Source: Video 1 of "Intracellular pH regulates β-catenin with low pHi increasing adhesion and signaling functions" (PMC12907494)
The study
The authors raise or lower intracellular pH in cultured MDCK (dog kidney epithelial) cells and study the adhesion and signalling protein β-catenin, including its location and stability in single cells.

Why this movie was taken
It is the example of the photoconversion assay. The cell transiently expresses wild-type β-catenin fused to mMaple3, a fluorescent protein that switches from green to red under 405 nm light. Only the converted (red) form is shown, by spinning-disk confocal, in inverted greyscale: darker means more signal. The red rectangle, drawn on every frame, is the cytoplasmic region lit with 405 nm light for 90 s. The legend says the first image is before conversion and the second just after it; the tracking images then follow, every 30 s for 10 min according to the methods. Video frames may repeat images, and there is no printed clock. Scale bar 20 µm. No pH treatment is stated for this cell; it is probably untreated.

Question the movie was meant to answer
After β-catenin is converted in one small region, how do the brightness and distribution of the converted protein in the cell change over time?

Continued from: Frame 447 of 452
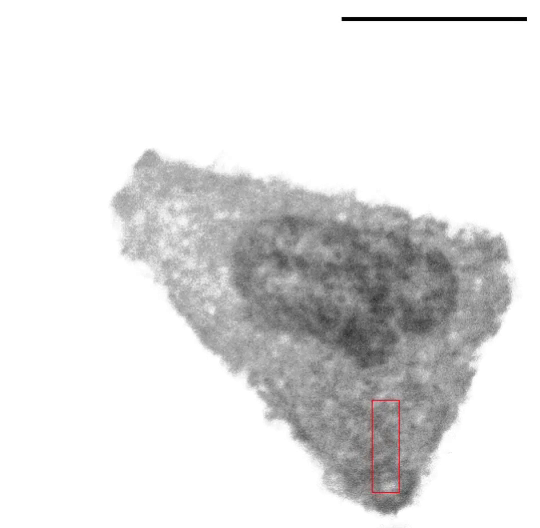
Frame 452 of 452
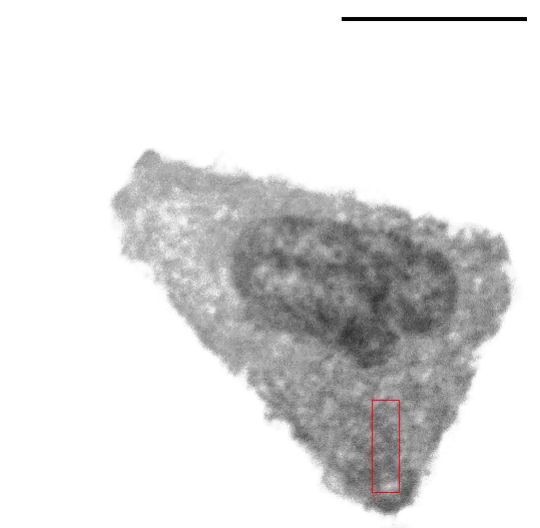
The cell finishes without net redistribution: converted β-catenin stays richest in the nucleus and at the tip, and palest in the far cytoplasm. The whole cell, source included, brightens by about 4% after the last dip while the nuclear lead over the cytoplasm stays level, so this reports neither import nor degradation.

The dense patch shows a dark core on one side and a small paler spot within its adjoining part, while its outline and cleft stay fixed. A small nuclear lobe with internal texture fits best, though a perinuclear structure remains possible.

Over the whole movie, the dimming in the first seconds was probably bleaching, dark-state entry or an imaging change. Marked protein then spread from the source, levelling off at the far end within about 2 min, while the nucleus filled more slowly, with a half-time of a little over 2 min, and overtook its surrounding cytoplasm at about 3 min. The remaining differences probably reflect retention, slow exchange or unequal accessible volume. Proteasomal loss cannot be separated from bleaching here without an unbleached reference, but no rapid late loss is visible.

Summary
Β-Catenin exchanges between soluble cytoplasmic, nuclear and, in other work, cadherin-bound pools. Light marked only existing protein here, so its signal should change through movement, degradation or loss of fluorescence. Times are estimates, assuming that the roughly 300 distinct images span the 10 min tracking evenly, about one every 2 s or 1.3 s per video frame.

The cell was blank before conversion (frame 1). At frame 2, just after it, marked protein saturated the tapered end well beyond the 3 × 10 µm box, suggesting a mobile pool that diffused during the 90 s exposure, and the presumed nucleus was paler than the cytoplasm beside it. Signal then dropped everywhere within seconds, probably through bleaching, a dark state or an imaging change. From about frame 10 the far end and nucleus gained while the source fell. The far cytoplasm levelled off within about 2 min. The nucleus filled more slowly, with a half-time of about 2.2 min, matched its flanking cytoplasm at about 3 min (frame 140) and kept gaining slowly, to about 1.3 times it on the display scale at the end. Tip and nucleus stayed rich, with no visible junctional build-up. Abrupt whole-cell dips of about 5–10% (for example at frames 24, 179, 312 and 447) left the regional pattern unchanged, and most later ones recovered, so they report imaging brightness, not biology.

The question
The converted protein is brightest and most confined just after conversion, then dims at the source and spreads, first through cytoplasm and then into the nucleus. The movie answers the distribution part clearly: compare frames 1, 2, 23, 81, 138 and 219, with 369 and 452 showing the slow phase. It answers the brightness part only partly. Saturation hides the initial source level, and after the first half-minute whole-cell signal wanders but falls only by roughly a tenth. A 60 min half-life, as measured in Xenopus egg extract (PMC212691), would remove about that much in 10 min, so slow degradation can be neither shown nor excluded beside bleaching. No rapid loss is visible, and stability cannot be judged from this cell alone.

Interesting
First, the nucleus changes from about half the signal of its flanking cytoplasm to more than it. In unstimulated HAP1 cells endogenous β-catenin is depleted from the nucleus, with a ratio near 0.65, rising to 1.08 after Wnt (PMC8341982). Overexpression, retention by TCF/LEF, or less free volume in the cytoplasm could explain the enrichment here. Confidence is high for the reversal and low for retention. Add DNA and volume markers, compare a binding-deficient mutant, and bleach the nucleus to measure exchange.

Second, a dense patch sits at the source-facing nuclear edge, beside two lobes spanning about 25 µm. It fills a bulge that began pale with the nucleus, inside a border that never moved, so it is probably a nuclear lobe rather than a perinuclear structure; whether the large lobes are one nucleus or two is open. Confidence is moderate. DNA and lamin labels with z-stacks would decide.

Third, the source gradient relaxes over minutes although free β-catenin, at about 15 µm²/s (PMC8341982), should level this cell within tens of seconds, and the tip stays rich to the end. Slow complexes, crowding or tip thickness could explain this; few cadherin sites or slow exchange could explain the unmarked edges. Confidence is low to moderate. Label E-cadherin, convert protein elsewhere, and normalise to a volume marker.

